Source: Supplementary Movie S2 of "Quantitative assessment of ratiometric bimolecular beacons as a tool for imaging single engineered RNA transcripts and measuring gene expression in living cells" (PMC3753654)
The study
The authors test ratiometric bimolecular beacons (RBMBs), hairpin oligonucleotide probes put into cells by microporation (electrical pulses), as a tool for studying RNA in live cells. The probe's reporter dye (CF640R, far red) is quenched when the hairpin is closed and brightens when it opens on complementary RNA.

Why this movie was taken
It is a live-cell test of the probe in a second cell line. The cells should be CHO-GFP-96mer, Chinese hamster ovary cells expressing a GFP RNA with 96 tandem repeats in its 3'-UTR, each with one probe site. They were given 0.4 µM RBMBs and filmed 1–5 h later. Single panel, greyscale, reporter channel only; widefield, 100× objective, streamed. The printed clock runs from 0 to 38.036 s, about 0.5 s per frame. Scale bar 10 µm. The coloured bar at lower right marks time, not signal.

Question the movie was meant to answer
What does the reporter signal look like inside these living cells, where is it, and does it change over time?

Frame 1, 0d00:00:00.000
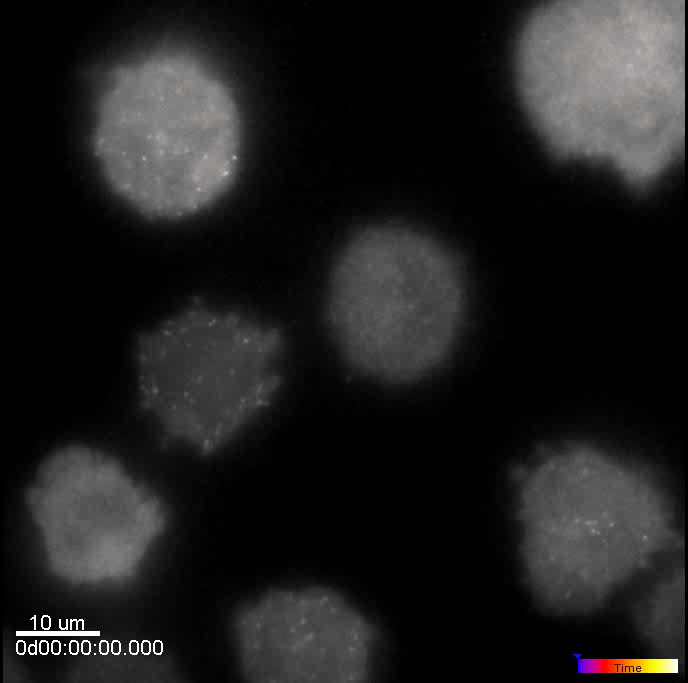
These CHO cells should be transcribing a GFP RNA whose 3'-UTR carries 96 copies of a probe site. Normally such an mRNA is made in the nucleus, exported and translated in the cytoplasm, where it moves by diffusion and sometimes along the cytoskeleton. A beacon that meets its site is opened by base pairing, which separates reporter from quencher. One transcript can hold dozens of opened beacons, so it should stand out as a point, while unbound or incompletely quenched probe gives a haze. The movie tests whether such points exist in living cells and how they behave over 38 s.

At time zero the cells already carry probe, in unequal amounts: several are peppered with small puncta over a diffuse signal. In the cell left of centre, puncta are concentrated toward the ragged margin around a dimmer interior, probably the nucleus. The central and upper-right cells are mostly diffuse, which could reflect few target RNAs, excess background probe or a different focal plane. The cells are compact, some nearly round and about 17 µm wide, so they are probably not fully spread since microporation. The puncta are candidate single mRNAs, but probe trapped in vesicles or aggregates could look similar; one frame cannot distinguish these.

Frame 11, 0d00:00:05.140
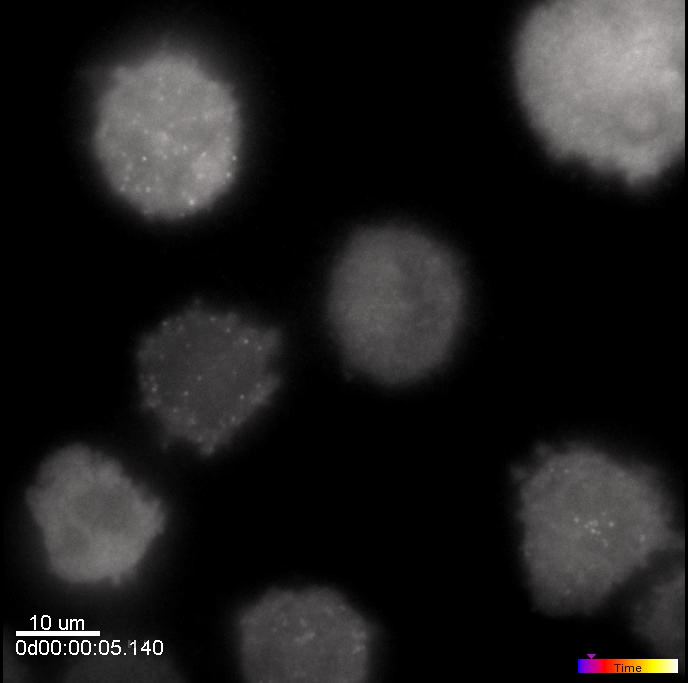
Some puncta are rearranged within seconds inside cells whose outlines barely move, as expected for small, mobile cytoplasmic particles. In the upper-left cell, the group of bright points along one margin thins out and a bright point stands out near the lower edge. Published diffusion rates for cytoplasmic mRNA, about 0.1-0.4 µm²/s in fibroblasts (PMC4764586), predict displacements of a micrometre or more in 5 s, plus movement out of the focal plane, so some points should vanish without the RNA being degraded or losing its probe.

Other particles do not roam. The brightest members of the central cluster in the lower-right cell move by no more than about 0.15 µm, an interior punctum in the upper-left cell by less than 0.05 µm, and a bright particle near the upper-right edge of the left-of-centre cell by about 0.1 µm. Probably some mRNAs are held by cytoskeleton, membranes or translating ribosomes, though slow vesicles containing probe could do the same. The diffuse signal drifts down by up to about 3% in most cells but rises by about 5% in the upper-right cell, so there is no general wave of probe opening in these 5 s.

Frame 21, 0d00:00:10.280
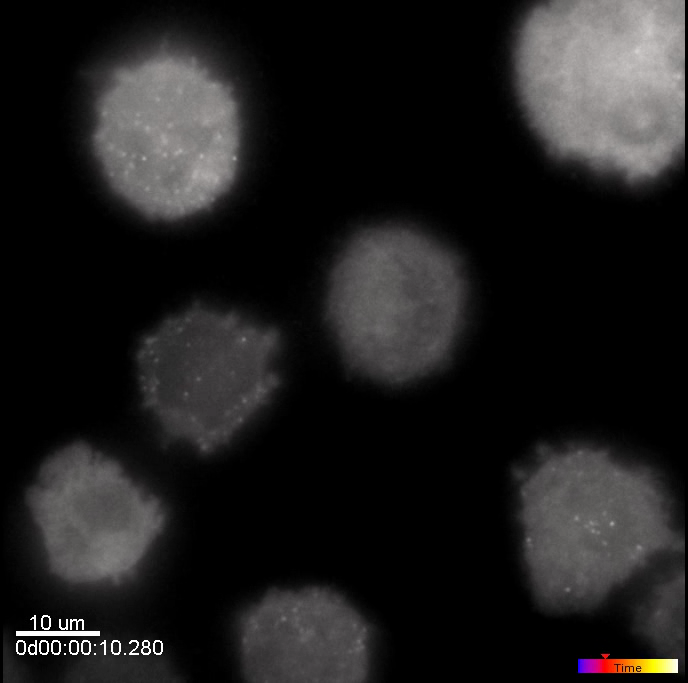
The particles now separate into two behaviours: some are effectively held in place, others turn over within seconds. In the lower-right cell several members of the central cluster keep nearly the same positions, as do two puncta over the dim interior of the left-of-centre cell, each moving by no more than about 0.15 µm. Free diffusion at even 0.1 µm²/s would have carried them about 1.4 µm, so these are probably tethered or caged, whether mRNAs held by cytoskeleton or membranes, or probe in vesicles. By contrast, the bright particle at the lower edge of the upper-left cell is gone, and points stand out at the margins of the lower-right cell, which probably means movement through focus rather than decay or new hybridisation.

The dim interior fits a nucleus with little probe; RBMBs carry a domain that promotes nuclear export (PMC3893274). The two puncta there may therefore lie above or below it. In the upper-right cell a dark ring around a brighter centre sharpens, probably a structure excluding probe.

The haze has begun to rise, by about 3-8% over these 5 s in every cell except the lower-left one, which stays flat. A display change would have lifted that cell too, so reporter is probably becoming less quenched, either because probes open or because the exciting light weakens the quencher.

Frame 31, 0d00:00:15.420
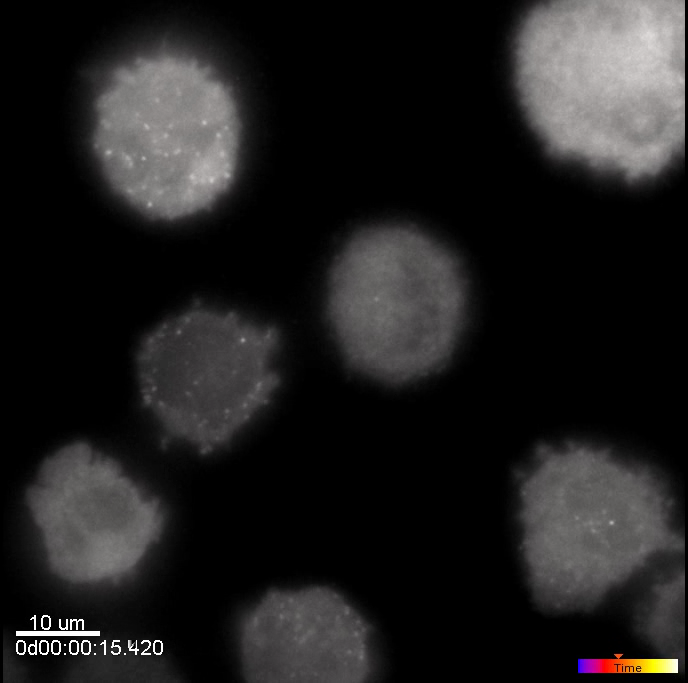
Individual cells now gain and lose resolvable particles independently. In the upper-left cell, brighter puncta build up over the last two seconds or so near the lower right and left margins, while in the lower-right cell the marginal particles fade. Synchronous hybridisation or bleaching would change the puncta of all cells the same way, so particles moving in and out of focus remain the likelier cause. The mostly diffuse central cell shows one faint punctum for the last 3 s, so it is not wholly without particles.

The brightest particle in the lower-right cluster moves only about 0.13 µm over 5 s, implying an apparent diffusion below roughly 0.002 µm²/s, some fifty-fold under the slow free-mRNA value. It is probably anchored, or is a vesicle or aggregate. The two puncta over the left-of-centre cell's dim interior are dimmer but still present; one creeps about 0.5 µm and the other 0.2 µm, so they are held loosely rather than fixed. The ring in the upper-right cell persists, favouring a real intracellular structure.

The haze rises by another 3-8% in all cells but the lower-left. This is spread through the cells and is not matched by a common gain in puncta, which argues against new binding to the repeat RNA as its main source.

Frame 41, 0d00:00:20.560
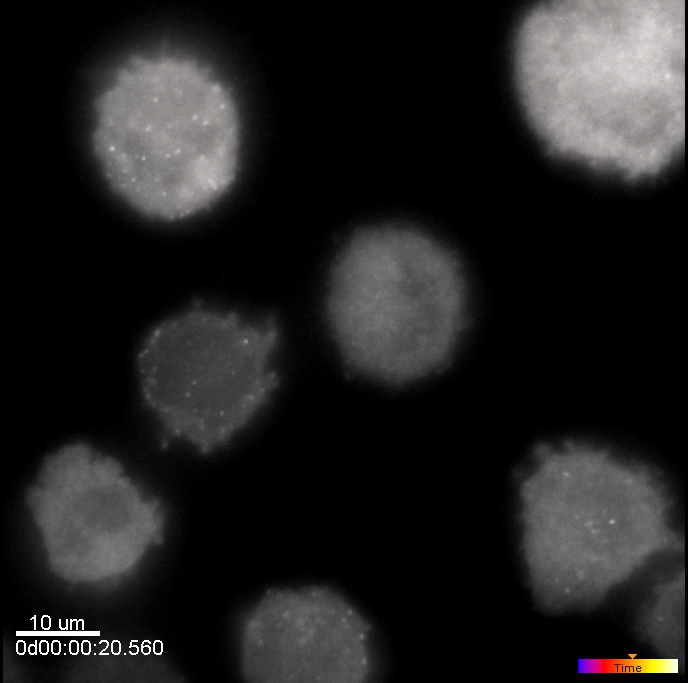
Held and mobile particles coexist within the same cell. In the upper-left cell, several interior puncta keep nearly the same positions over these 5 s, one within 0.05 µm. The cluster near the lower-right margin stays sharply punctate until half a second ago and only in the current frame is drawn out into short streaks along the margin. With streamed exposures lasting up to half a second, particles moving during one exposure would look like this, so probe release or bleaching need not be invoked. Hindered motion is therefore not special to the lower-right cell's cluster, whose brightest member moves only about 0.13 µm. A single displacement gives only a rough diffusion rate; the persistence supports confinement but does not identify the anchor or exclude vesicles.

The central cell's faint punctum fades out after about 7 s in view, and a sharp point appears in the upper-right cell within the last second, showing that heavy haze can coexist with particles. That cell's ring persists, but its brighter centre is less distinct.

The haze gains another 2-6% in all cells except the lower-left. The rise continues smoothly while particles come and go, so the two probably have different causes.

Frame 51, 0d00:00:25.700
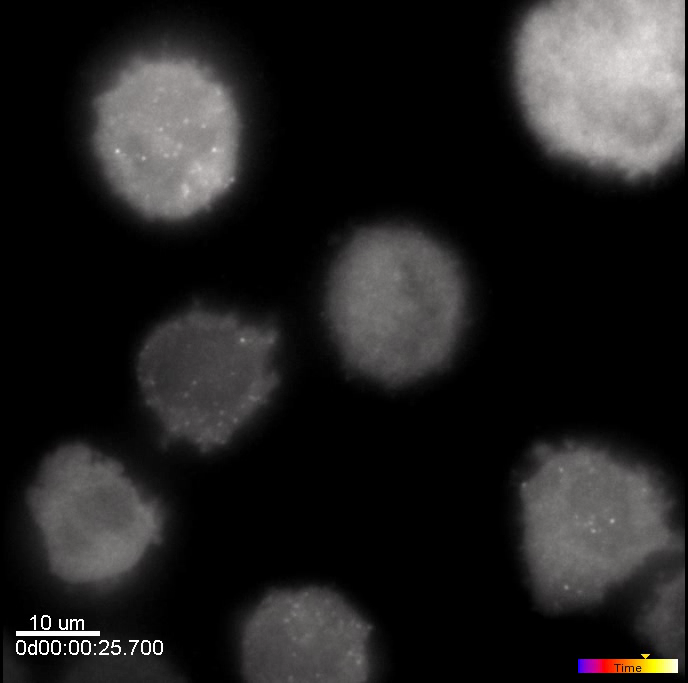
The streaked particles in the upper-left cell never lost their signal. Sharp puncta are back at its lower-right margin within half a second, and at least one stays visible there for nearly the whole interval. This fits brief motion blur far better than probe release or bleaching. Elsewhere in this cell, one interior punctum barely moves, while a brighter one near the left margin is displaced by about 0.6 µm, if it is the same particle.

In the lower-right cell, the brightest cluster member can be followed from time zero, now about 26 s, when free mRNA at 0.1 µm²/s would typically have wandered over 3 µm. It has crept about 0.5 µm, steadily in one direction, while another member stays within 0.1 µm. Both therefore seem attached to something, one of them to a slowly shifting structure. The cluster lies over a dim round area about 9 µm across, probably the nucleus, so its members could sit above, below or on the nuclear envelope, or less likely be nuclear RNA.

The left-of-centre cell loses many left-margin puncta but keeps the bright one near its upper-right edge. The upper-right cell's sharp point lasts only about 2 s; its ring remains. Haze gains a further 2-4% in all cells but the lower-left.

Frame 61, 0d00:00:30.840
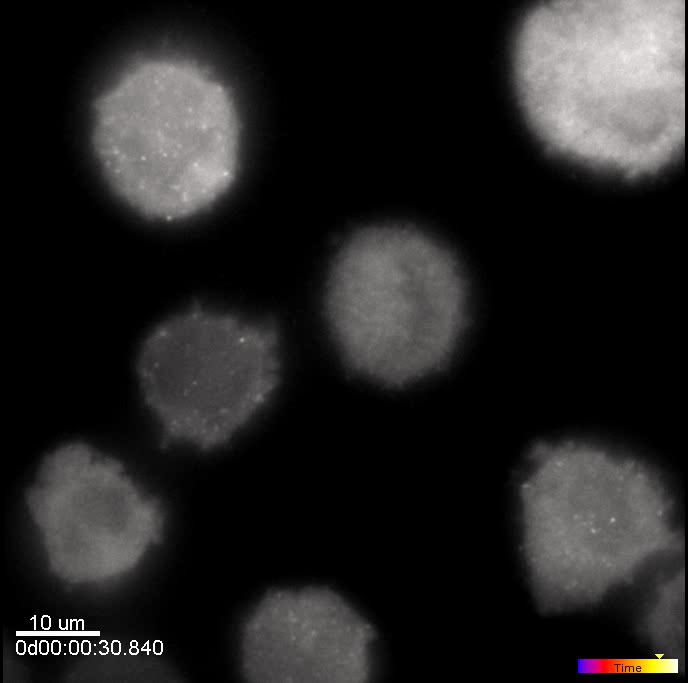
Restraint seems to act on individual particles, not on whole stretches of cytoplasm. In the left-of-centre cell, the bright punctum near the upper-right edge moves no more than about 0.1 µm, while its dimmer neighbours toward the margin fade over the same 5 s. If those neighbours drifted out of focus, the local cytoplasm is fluid enough to let them go, so the bright particle, in view since time zero, is probably bound to something, or is a larger body such as a probe-filled vesicle.

The upper-left cell shows the mobile extreme. A particle at its lower-right margin dims midway, brightens again and ends about 1 µm away, if it is the same one, which is compatible with published mRNA diffusion. Another bright point appears at its lower edge only by the current frame, while a nearby interior punctum stays put.

The lower-right cell's brightest cluster member has now held for about 31 s, creeping some 0.6 µm in all, when free mRNA would typically cover about 3.5 µm. Haze rises another 2-5% in all cells except the lower-left, where it changes by less than 1%. The probe has been inside these cells for at least an hour, so a rise during the seconds of filming suggests an effect of the exciting light more than fresh hybridisation.

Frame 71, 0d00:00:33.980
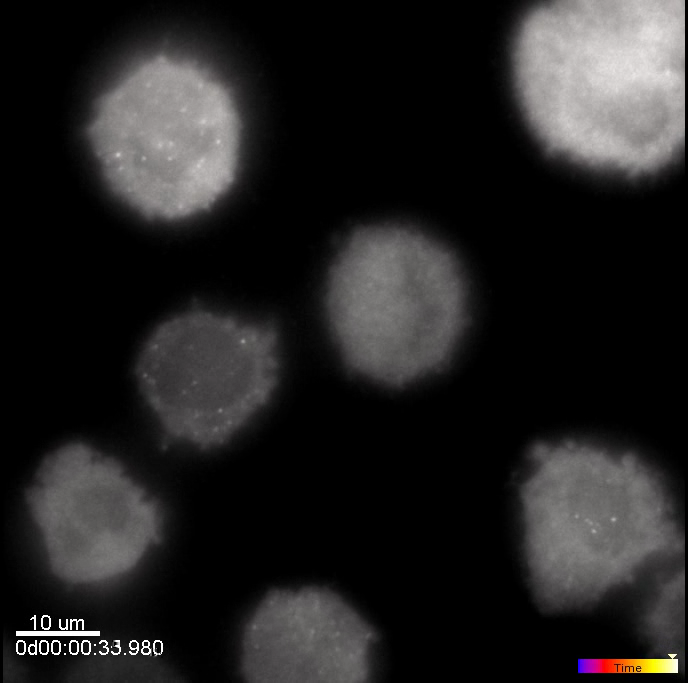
Confinement and turnover continue side by side. The interval is about 5 s: half-second steps place this frame at 35.980 s, the printed digit being smeared.

In the upper-left cell, the bright lower-right margin particle stays visible for the first 3 s and is then lost, along with the point at the lower edge. An interior punctum barely moves, while puncta near the left margin brighten, so this cell is not simply bleaching.

In the left-of-centre cell, puncta reappear along the left and lower margins, as expected if particles move in and out of focus. The bright upper-right particle shifts only about 0.2 µm. Two faint points over the dim interior also hold position, as they have for most of the recording, probably bound particles above or below the nucleus.

The lower-right cell's brightest cluster member has now held for about 36 s, far longer than unhindered mRNA should, though this still cannot distinguish tethered RNA from probe in vesicles. Haze gains only about 1-3% where it had been rising and stays flat in the lower-left cell, so the rise is slowing, as expected if the supply of quenched probe is being used up or bleaching has begun to offset it.

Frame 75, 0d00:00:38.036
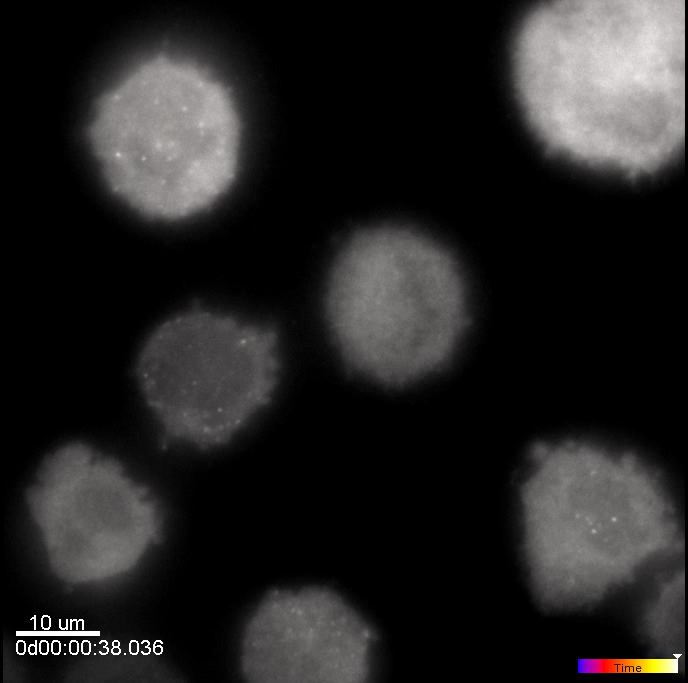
The recording ends with particles still divided between held and exchanging populations, even over this short step of about 2 s, in which free mRNA at the slower published rate would move roughly 0.9 µm. In the upper-left cell, two puncta in the left half stay within about 0.1 µm, while close neighbours of one disappear, the right-margin point fades and others emerge near the left edge. That local exchange again favours movement through focus over bleaching.

The lower-right cell's brightest cluster member has now held for all 38 s, creeping about 0.7 µm, so its confinement is firm although its anchor is unknown. In the left-of-centre cell, one of the two faint points over the dim interior dims but does not move away.

Overall, some cells show puncta over haze, and the haze itself has risen: by about 18-38% since 5 s in every cell except the lower-left, which is unchanged. Numbers of bright puncta did not rise with it, so progressive binding to the repeat RNA is not supported; light weakening the quencher is a more likely guess. The mobile puncta are compatible with single mRNAs; proving it would need cells lacking the target or an independent RNA label.

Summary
Transcripts carrying 96 probe sites should open many beacons each and appear as cytoplasmic points over a haze of unbound or incompletely quenched probe. From 0 s these cells showed both signals, in unequal proportions. The particles fell into two behaviours. Some vanished, appeared or streaked within seconds, independently in different cells: the upper-left cell's right-margin puncta blurred for a single frame near 20 s, stayed visible until about 34 s and were then lost, as expected of particles moving in and out of focus. Others were held for all 38 s: an interior punctum there stayed within about 0.1 µm, and in the lower-right cell one cluster member stayed within 0.1 µm while the brightest crept steadily by about 0.7 µm, when mRNA diffusing at 0.1 µm²/s would typically cover nearly 4 µm. The haze was not steady. From about 5 s it rose by 18-38% in every cell except the lower-left, which stayed flat, and the rise slowed toward the end. In the lower-right and left-of-centre cells cytoplasm brightened more than the dim round interiors, probably nuclei, which became clearer for that reason.

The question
Inside these cells the reporter forms a diffuse haze plus discrete puncta. Puncta surround the dim interior of the left-of-centre cell, with a few over it, scatter through the upper-left cell, and in the lower-right cell cluster over or beside the probable nucleus; the central and lower-left cells are almost wholly diffuse. The pattern changes in two ways: puncta rearrange within seconds, and haze rises over tens of seconds without a matching gain in bright puncta. The movie answers appearance, location and change clearly (0, 10, 20 and 38 s), but widefield focus limits tracking, and the absolute size of the rise depends on the display scale. It does not show that puncta are target mRNAs. In HT1080 cells carrying the same kind of repeats, spots were absent when the repeats were missing (PMC3893274); the same control or an independent RNA label is needed here.

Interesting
First, puncta and haze are not proportional. The left-of-centre cell has weak haze and many puncta, while the central cell has more haze and almost none. Target supply, rather than probe delivery, may limit puncta. I am moderately sure of the pattern, but not of the cause, since focus and haze hide particles. Z-stacks with the reference dye and single-molecule FISH in the same cells would test it.

Second, held particles have mobile neighbours. They could be mRNAs tethered by ribosomes on membranes or by cytoskeleton, or vesicles containing probe; those over the lower-right nucleus might be perinuclear or, less likely, nuclear. Confined, diffusing and directed transcripts have all been described with this probe in HT1080 cells (PMC3893274). I am confident of the confinement, not of its cause. Puromycin, cytoskeletal drugs and endosome markers, with tracking and a nuclear stain, would discriminate.

Third, the haze rises in all cells but one. One flat cell among rising neighbours of similar brightness rules out a simple display change, and the rise survives when out-of-focus glow around each cell is included, so focus is not a sufficient cause. Because probe had been inside for at least an hour, light that weakens the quencher is my best guess; the flat cell may hold mostly probe that was already open. Nonspecific opening or degradation is also possible. In another movie of the study one cell's haze also rose, by about 60% in some 25 s, before falling, while a third movie only declined. I am confident of the rise, not of its cause. Varying the light dose, leaving dark gaps, and using a probe without a quencher or without a target would decide.

